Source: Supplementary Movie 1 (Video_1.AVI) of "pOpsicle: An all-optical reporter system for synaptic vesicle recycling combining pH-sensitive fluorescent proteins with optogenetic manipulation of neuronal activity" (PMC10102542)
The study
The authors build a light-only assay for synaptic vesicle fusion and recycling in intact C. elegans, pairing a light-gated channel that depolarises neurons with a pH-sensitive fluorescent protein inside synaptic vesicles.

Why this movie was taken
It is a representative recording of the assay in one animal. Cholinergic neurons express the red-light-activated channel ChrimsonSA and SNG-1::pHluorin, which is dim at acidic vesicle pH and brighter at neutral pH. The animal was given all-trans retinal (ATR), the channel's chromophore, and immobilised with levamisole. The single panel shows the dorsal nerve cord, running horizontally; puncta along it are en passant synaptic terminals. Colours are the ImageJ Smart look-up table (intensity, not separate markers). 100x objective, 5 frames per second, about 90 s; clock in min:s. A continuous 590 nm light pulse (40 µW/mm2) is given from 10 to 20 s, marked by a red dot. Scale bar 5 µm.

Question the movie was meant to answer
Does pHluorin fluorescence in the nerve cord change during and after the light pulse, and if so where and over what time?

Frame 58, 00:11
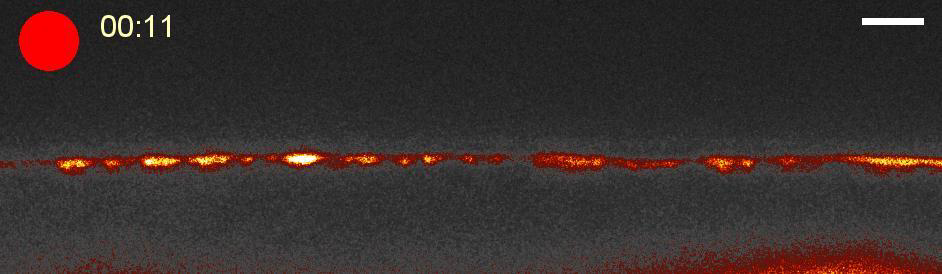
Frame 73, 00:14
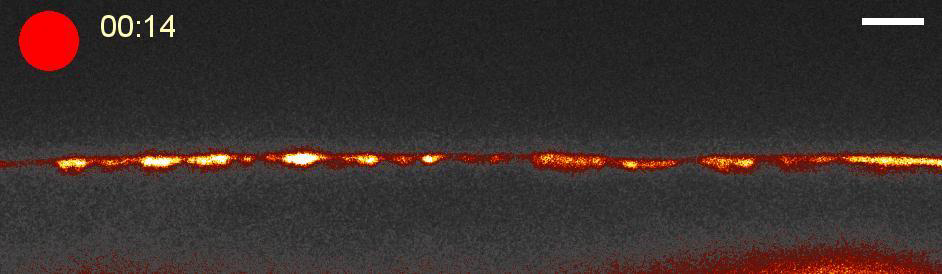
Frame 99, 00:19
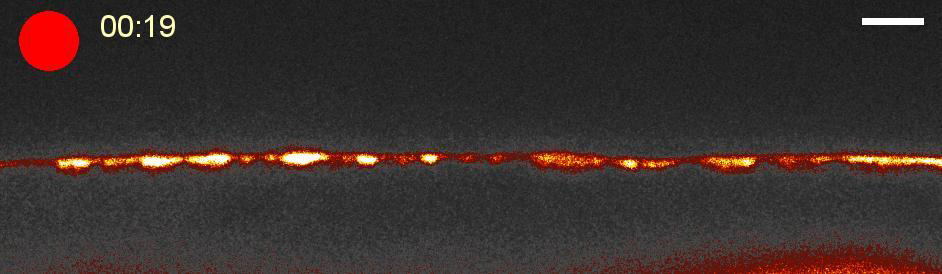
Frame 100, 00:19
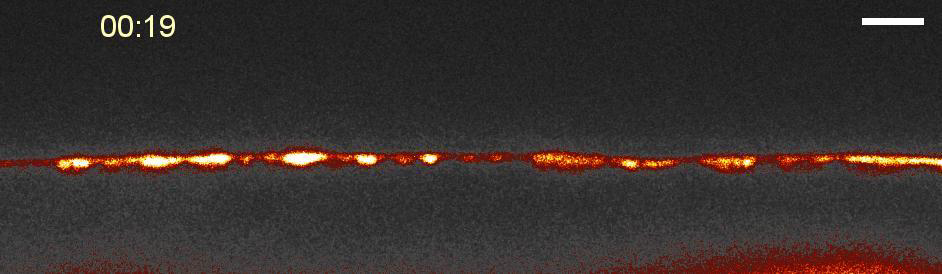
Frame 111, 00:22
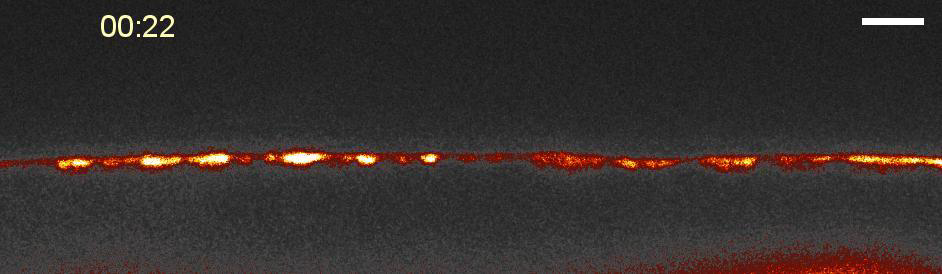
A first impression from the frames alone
Evoked gain appears beside, not on top of, the resting bright pool within single terminals. Frames: at rest the double terminal is brightest in one lobe. During the pulse its other lobe, about 2 µm away, brightens until the two are nearly equal, and the original lobe dominates again as recovery proceeds. The larger neighbour of the brightest punctum behaves similarly: its lasting bright core sits toward the brightest punctum at 41-48 s, whereas its resting brightness was centred further away. Inference: the standing unquenched pool and the sites of evoked accumulation may be separate subdomains, or terminals of two axons that overlap in the bundle. The notes treat these terminals as single units, which would average two behaviours.

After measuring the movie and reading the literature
Bright resting spots are not the strongest responders
In one worm's nerve cord, how brightly a spot glowed at rest did not predict how much it gained when the neurons were switched on, and in 4 of 13 neighbouring pairs of spots the brighter partner swapped during the light pulse and swapped back by the end of the recording.

What cannot be tested comes first: there is one cord recording, with no active-zone label, no single-axon expression, no acid quench and no second animal. The pattern can be measured; its cause cannot.

A pHluorin-tagged vesicle protein glows at rest wherever reporter is unquenched, and brightens where vesicles fuse. The first reader saw these occur side by side in two elongated terminals.

For the double terminal this is right. Its lobes sit 1.9 µm apart. The right lobe has 0.45-0.50 of the left lobe's signal at rest, 1.07 late in the pulse, 0.84 at 43 s and 0.65 at the end; the change begins at frame 53, two frames after light onset. Saturation is at most 0.3% and the change survives a 3 px shift. In the clipped red channel the lobes only become equal. The left lobe also gains, by about 46% against 219%, so 'not on top of' is too strong. The second example is insecure: its responding lobe is over 20% saturated, the balance never returns, and its reversal fails the shift test.

Picking lobes automatically gave 13 neighbouring pairs. Their ratio changed more than 1.3-fold in 10, reversed in 6 and reversed with return in 4. Seven did not reverse. Across 18 unsaturated lobes resting signal and gain were unrelated (rho=-0.11), so gain neither follows nor avoids resting brightness. Three of the four returning pairs join mostly separate puncta, which makes the double terminal look like two sites that happen to lie close together. The RIM movie shows no reversed pair.

The simplest reading, inferred and not shown, is that neighbouring varicosities differ in standing reporter relative to releasable vesicles. Worm active zones are sub-micron to about 1 µm, which favours two sites over subdomains of one; one axon or two cannot be told. Equal recovery of both lobes at 43 s, and no transverse offset after drift correction, give no extra support. Drift does not explain the rise and fall in the double terminal, though only one weakly responding punctum serves as control.

The idea is known: a worm pHluorin study says some puncta contribute to F0 but not to change, and culture work separates resident from newly fused protein. The source paper's Figure 2G plots this very behaviour, but its text and Figures S3 and S4 analyse whole regions. What remains is a modest caution: whole-cord dF/F mixes sites with unrelated resting signal and gain.

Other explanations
1. Subdomains inside one terminal (release area vs surface or endocytic pool), about 0.15. For: newly fused proteins are confined and recluster periactively in hippocampal boutons (PMC4598626). Against: about 2 µm separation, and the same behaviour between separate puncta. Not excluded.
2. Drift or focus, about 0.05 for the double terminal, 0.2 for the neighbour. For: the cord moves up 1.5-2 px by the end of the pulse and up to about 4 px by the end of the movie; left-side x drift 2-3 px; B's transverse profile fits its resting shape less well (r 0.96) than A's (0.997) and its drift estimate is smaller (0.5 vs 1.7 px). Against: drift is progressive while B/A rises then falls; +/-3 px leaves B/A at 0.46-0.51 at rest and 0.96-1.14 in the pulse. Correction: x112 is not a silent control, it gains about 55%; only x404 responds weakly, about 23%. So the control for focus is one punctum.
3. Display saturation or colour table, about 0.02 for the double terminal. It does explain the hollow ring on the brightest punctum and may bias pairs with x219, 303, 368, 429 (10-40% saturated).
4. A moving reporter packet, under 0.05: one particle moves from about x910 to x815 at frames 250-290, after the pulse and not at B. It may affect the late 787/819 pair.
5. A static bright object overlapping A, about 0.1; not excluded and a special case of the main reading.

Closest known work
Nearest: PMC5705214 (opened at passages), C. elegans VGLUT-pHluorin. Same: small puncta contribute to F0 but not to fluorescence change, attributed to secretory-pathway reporter; possible heterogeneity among regions of one axon noted and not pursued. Differs: sensory neurons, mentioned as a confound. Left as new: a count of neighbouring motor-cord puncta whose ranking reverses, in one animal.
PMC4598626 (opened at passages): newly exocytosed proteins handled apart from the pre-existing surface pool; hippocampal, sub-bouton.
PMC3762212 (opened at passages): worm neuromuscular junction EM, fusion across the active zone, endocytosis at its edges; sub-micron.
PMC6533288 (opened at passages): surface-resident vs newly exocytosed pHluorin labelled separately in culture.
PMC6010539 (opened): nothing relevant found.
PMC10102542: the source.

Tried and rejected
First crops missed the cord. First colour inversion wrapped at 8 bits (discarded). Phase-correlation y drift was underestimated and re-measured. A two-plane separation of gain and resting signal was sought and disappears with 1-2 px drift correction. Different decay was considered as evidence for distinct lobes and dropped, because recovery at 43 s is equal. x112 was first used as a low-response control and is withdrawn, since it gains about 55%. A general rule that gain avoids resting-bright sites was tested and rejected: rho=-0.11, n=18. The neighbour's reversal fails the shift test. Ten searches found no such rank reversal in worm motor terminals; Dittman and Kaplan 2006 was not retrieved, so it is untested.

